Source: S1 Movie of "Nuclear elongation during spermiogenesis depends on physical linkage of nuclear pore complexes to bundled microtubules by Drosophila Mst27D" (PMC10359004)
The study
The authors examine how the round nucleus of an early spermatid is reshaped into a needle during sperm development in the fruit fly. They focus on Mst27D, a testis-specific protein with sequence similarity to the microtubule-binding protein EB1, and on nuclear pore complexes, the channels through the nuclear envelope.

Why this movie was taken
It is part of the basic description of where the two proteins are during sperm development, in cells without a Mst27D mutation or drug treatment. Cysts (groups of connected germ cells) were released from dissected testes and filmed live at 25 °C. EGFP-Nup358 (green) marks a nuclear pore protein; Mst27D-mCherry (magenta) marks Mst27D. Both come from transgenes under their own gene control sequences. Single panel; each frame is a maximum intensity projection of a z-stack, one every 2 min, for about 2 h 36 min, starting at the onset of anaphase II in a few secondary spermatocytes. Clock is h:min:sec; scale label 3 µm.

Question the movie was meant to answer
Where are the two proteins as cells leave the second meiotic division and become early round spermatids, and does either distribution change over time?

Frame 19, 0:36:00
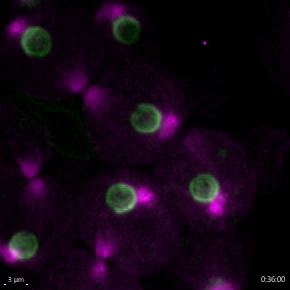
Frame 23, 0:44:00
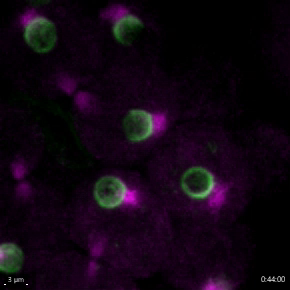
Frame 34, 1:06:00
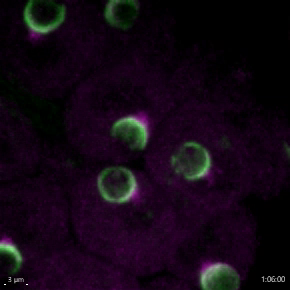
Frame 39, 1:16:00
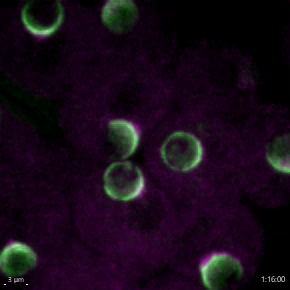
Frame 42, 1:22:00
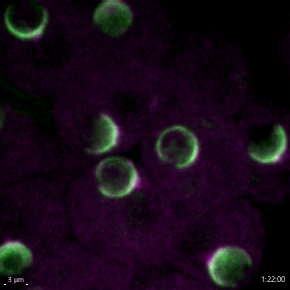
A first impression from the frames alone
Pores empty from half a nucleus within a few minutes and leave a sharp, nearly straight cap border. At 0:52 Nup358 still outlines a closed nucleus. By 0:56 its far side is missing, and by 1:02 it is a half-disc with pointed corners and a clear edge. The Mst27D patch stays in profile at the rim, so end-on tilt is a poor explanation. My earlier note found total Nup358 kept to about 10%, which favours movement over loss. Rim asymmetry was already present by about 0:44, so a slow bias seems to end in a fast step. Inference: this looks more like cooperative clustering, a membrane domain with a border, or a sudden release of far-side anchorage (for example lamina) than slow diffusion to a sink.

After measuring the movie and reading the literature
Nuclear pores seem to leave half a nucleus
In one of three fly sperm-cell nuclei that could be followed, the nuclear-pore signal goes from a full disc to a half-disc within about four minutes, but the nucleus turns meanwhile and the gaps of the other two shrink again after opening, so how fast the pores really move cannot be told.

After meiosis, the round nucleus of a fly spermatid confines its pores to the half facing the centriole. The first reader saw one nucleus lose far-side signal within minutes and inferred a cooperative border or a sudden release from anchorage.

The decisive test, pore density over the nuclear surface in 3D, cannot be run on these projections. The claim also rests on 1 of 3 nuclei that could be followed. In that nucleus the change is real in the image: a disc at 0:54, a half-disc by 0:58, with the rim gap going from 18° to 114° and the far half's share of signal from 0.36 to 0.22 after a slow decline. The frame cited as closed, 27, repeats frame 26. The step shows at two of three thresholds and is lost at the third. The border is not sharp: 10-12 pixels, against 4-6 for a simulated sharp cap at tilts up to 45°.

Does the image speed equal pore speed? The nucleus turns about 29° in the image plane during the step. In the other 2 of 3 nuclei gaps shrink after opening; the right one falls from 168° to 36° and is 174° two frames later, at every threshold a reversal. Net loss of pores from that side cannot do this; changing view can. A fourth nucleus visibly rolls its Mst27D patch across its face at the same time.

Several results go against rolling as the whole story. Gap changes do not correlate with in-plane turning in any of the three nuclei. The nucleus in question never closes again by more than 30°. Its patch stays at the rim and does not extend outward on opening. Its far edge narrows from 20-21 to 10-12 pixels, and no single border softness simulated gives both values at plausible tilts. Yet a fixed cap with free tilt fits the whole series almost as well as a changing one. The models are crude and assume full depth.

I infer modest real narrowing of the border plus rolling, about 50%; a truly fast step, about 30%. The mechanism, whether clustering, membrane domain or lamin release, is untested.

The paper reports the process from this movie as taking about an hour, cause unknown, and S6A shows closed to open within 20 minutes. A later preprint says pores rapidly form a crescent. What is left is an unproven minute-scale step in one nucleus. Other opened movies cannot test it.

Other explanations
1. True fast retreat or sharpening within about 4 min in U, rolling minor: about 30%. For: narrowing not reproduced by tilt, gap persists, patch stays at rim. Against: 1 of 3 nuclei; L goes from 18° to 138° over frames 42-58 with setbacks; step lost at the 35% threshold; simultaneous turning.
2. Rolling of an already formed, unchanged cap alone: about 15%. For and against as above.
3. Part of the nucleus leaving the projected z range: about 5%. The number of planes projected for S1 was not found; black-centred rings suggest limited coverage. Against: the half-disc's face stays filled and L and R keep closed or nearly closed outlines over 28-31.
4. Loss of far pores with new ones in the cap: not separable here.
5. Cooperative clustering, membrane domain or lamin release: wholly untested; no lamin, membrane or mobility data in this movie.

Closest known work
Nearest, opened: PMC10359004 (source): same movie and process, given as an hour-long change, with S6A showing closed to open within 20 min. Left as new: only the slow-then-step time course and border narrowing in one nucleus, unproven in 3D. Opened: PMC13142455 (preprint 2026): GFP-Nup133 and GFP-Nup107 "rapidly form a polarized crescent"; Spag4 and LamC fail to polarize after Nup133/107 depletion; no border kinetics in the passages read. Opened: PMC4786128: fixed lamin Dm0, small gaps at onion stage and asymmetry late; no pores, no live timing. Search result only, not opened: PMC11423811 (Spag4/Yuri centriole cap).

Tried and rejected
Gap change tied to in-plane turning: negative in 3 of 3 nuclei. Whole-field focus shift as sole cause: L and R stay closed or nearly closed over 28-31. Repeated frames as cause: 28, 29 and 30 are distinct. Gain change as cause: it comes after the step, frames 34-36. Projected total as proof of movement: rejected. Forward-model fits do not decide. Top-left gap angles unreliable at the image edge; only its patch path is used. Patch angle at frame 37 in a check is a tracking failure, not used. An earlier version of this report said rolling supplies most of the step; the border-width simulation and the negative correlation made me lower that.

